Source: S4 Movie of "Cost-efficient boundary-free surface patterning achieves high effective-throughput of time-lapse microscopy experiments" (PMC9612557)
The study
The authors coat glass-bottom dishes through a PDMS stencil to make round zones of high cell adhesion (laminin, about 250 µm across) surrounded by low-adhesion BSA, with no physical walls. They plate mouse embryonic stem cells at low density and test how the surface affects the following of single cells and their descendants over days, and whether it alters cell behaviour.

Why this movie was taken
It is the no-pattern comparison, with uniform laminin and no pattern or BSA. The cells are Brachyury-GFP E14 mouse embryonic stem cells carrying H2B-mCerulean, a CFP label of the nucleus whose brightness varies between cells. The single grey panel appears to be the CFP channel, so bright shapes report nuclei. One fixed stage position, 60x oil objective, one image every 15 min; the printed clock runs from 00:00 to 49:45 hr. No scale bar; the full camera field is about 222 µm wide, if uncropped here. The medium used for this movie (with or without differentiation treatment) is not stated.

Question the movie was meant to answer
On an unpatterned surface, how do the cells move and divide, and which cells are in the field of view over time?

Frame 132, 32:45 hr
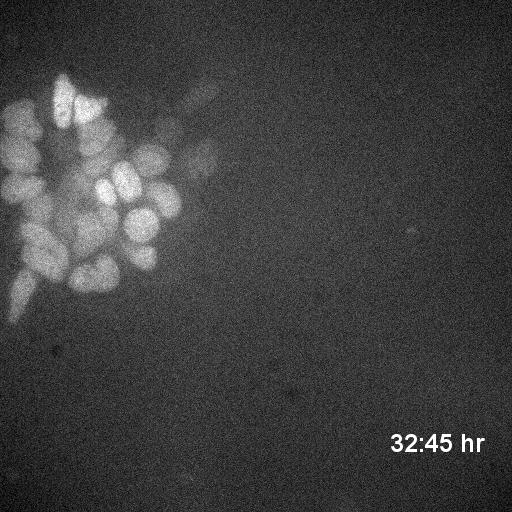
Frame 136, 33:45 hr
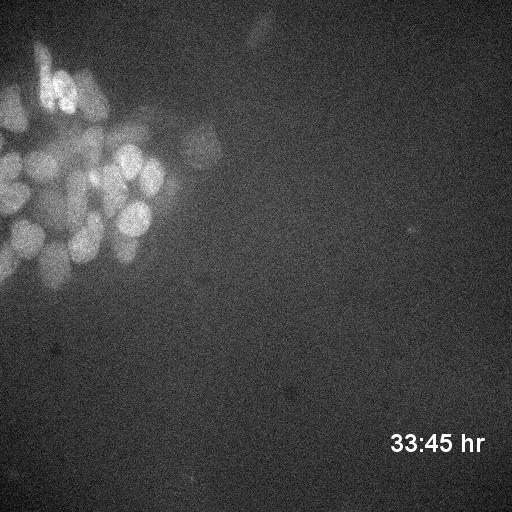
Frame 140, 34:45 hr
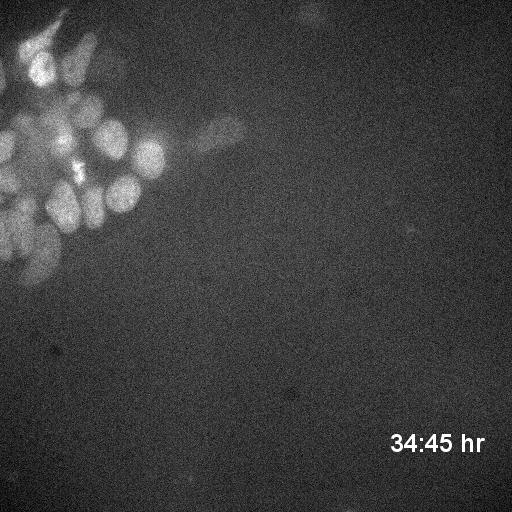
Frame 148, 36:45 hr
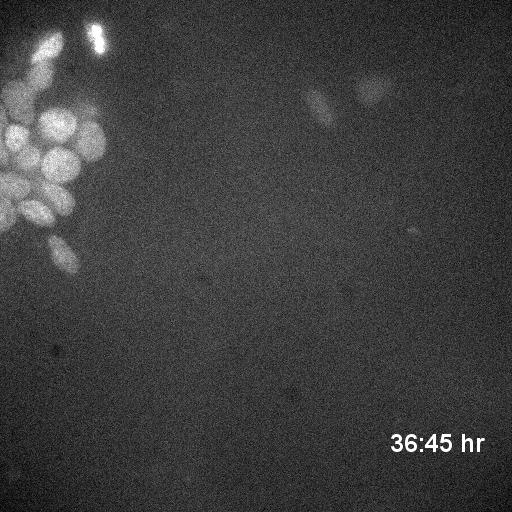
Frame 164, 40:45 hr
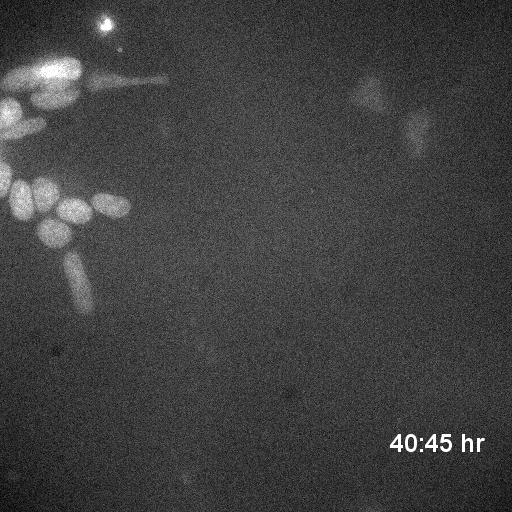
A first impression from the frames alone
A bright cell reaches a compact chromatin body and leaves the field with it; the two may be sisters. Seen: one intensely labelled tip nucleus forms a plate by 36:00 and becomes a compact lobed body by 37:00. The body hardly moves for over five hours and yields no daughters. A bright, stretched cell breaks out of the group, lies just beyond the body at 42:30, touches it at 42:45, and both cross the boundary by 43:45. Inference: the brightness matches the intense tip pair, possibly the founder's daughters, so one sister may have dragged or engulfed the other after mitotic death. Healthy pluripotent cells clearing a dead relative would be worth documenting. Sisterhood is unproven because the bright cell was partly out of view and crowded by others.

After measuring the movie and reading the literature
A crawling stem cell seems to tow remains
In one event, a crawling mouse stem cell touched the condensed remains of a cell that had apparently failed to divide, and the remains then left the view in step with it; whether they were swallowed, merely stuck, or belonged to a sister cannot be told.

Untested first: this single nuclear channel cannot show uptake, confirm death by a reporter, or prove kinship. What follows is one event.

At the colony tip two intensely labelled nuclei sit side by side until 34:45 (frame 140). One goes out of focus, and at 36:00 a condensed plate lies beside the remaining bright nucleus. It lasts four frames, then becomes a compact lobed body with one satellite fragment. No living daughter is seen. This looks like death during or just after mitosis, although one daughter may have floated off.

The body then stays almost still (median step 0.27 µm), with one excursion the first reader missed: between frames 158 and 160 it defocused and moved about 13 µm in two steps, its fragment staying put and no nucleus within 9 µm. It was loosely held.

From about 41:15 a bright, very elongated cell leaves the group, passes beyond the body, turns back and touches it at 42:45. In both measurable steps after contact, body and cell tip move together: (-13,-21) against (-8,-19) px, then (-15,-1) against (-14,-3). Other matched nuclei and stuck debris do not move this way. The fragment is gone from its place once the cell has passed.

Three results go against carrying. One earlier step, 158→159, also matched the bright tip cell's motion, without visible contact. The dead body at frame 112 vanished with no carrier, and a cluster in S3 seems to cross tens of µm unaided. S3 gave no clean repeat. I therefore put attachment at about 75%, divided between outside adhesion (40%) and engulfment (35%), with drift at 25%.

Sisterhood is weaker. The plate forms 14.5 h after the bright founder divides, near the reported cycle, and a sliver at the edge links the surviving pair member to the returning cell. But the founder's daughters cannot be followed through the crowd, the carrier has about 1.3-1.4 times the pair member's label, and a true second daughter would have gone 21-22 h without dividing.

The source paper's text, five figures and reviewer response do not report it. Uptake of dead neighbours is already documented in mouse gastruloids, blastocysts and epiblast chimeras. In my limited searches I found no printed ES cell towing remains over open laminin; that setting is all that is left as new. A membrane marker, z-stacks and a pH-sensitive corpse dye would decide between uptake, adhesion and drift.

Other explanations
1. Remains drifted off and the cell only passed over or beside them: about 25%. For: unaided jump at 158-160; one matched step without contact at 158→159; the frame-112 body and the S3 cluster move with no visible carrier. Against: two consecutive matched post-contact steps while bottom debris moved 0 px. Bottom debris is stuck down, so it excludes stage drift but not flow acting on loose bodies.

2. Stuck to or pushed by the outside of the cell: about 40%. For: the body lies beside or ahead of the nucleus and was already loose. Against: nothing decisive.

3. Engulfment: about 35%. For: co-motion, fragment gone too, related cells are competent. Against: no enclosure seen; followed for only 30-45 min.

(1-3 sum to about 100%.)

4. Stage drift or splice: under 3%; surroundings do not share the motion, no duplicated frames.

5. Independent of these: the plate did divide and the body is one dead daughter, about 20%. For: clipped signal roughly halves. Against: clipping, and no living daughter in focus.

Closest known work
Nearest: PMC13179131 (opened at keyword passages): mosaic mouse ES-cell gastruloids; at 72-96 h about 70% of H2B-emiRFP cells had taken up fluorescent material from H2B-mCherry neighbours, read as debris clearance. Same: ES-derived cells, H2B-labelled neighbour debris. Differs: flow cytometry in 3D aggregates.

PMC8085119 (opened by keyword): mouse blastomeres, including inner cell mass, engulf over 20% of apoptotic cells. Differs: blastocysts, not a moving cell on a surface.

PMC7290028 (opened by keyword): time-lapse of apoptotic bodies of aneuploid cells engulfed by neighbouring epiblast cells. Differs: inside embryos, no carrying.

PMC11390485 and PMC13522565 (not opened; abstracts only): corpse clearance by hair follicle stem cells and zebrafish epithelium.

Left as new: only the setting, one apparent carrying over open laminin by a motile ES cell. Uptake itself is not shown here.

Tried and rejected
Stage drift: rejected, surrounding nuclei and stuck debris do not share the motion. Dark-speck drift tracking: unstable minima, not used. Co-motion as proof by itself: weakened, since a non-contact matched step exists at 158→159. Integrated brightness as proof of sisterhood: inconclusive, clipping and overlap. Tracing founder daughters to the tip pair: breaks in the crowd. Directed search: unsupported, the cell overshoots before turning back. S3 as a repeat: corpse identity is lost between 15-min frames. Automated census of isolated compact bright objects also picks up mitoses and misses bodies under the colony, so no encounter rate was computed.

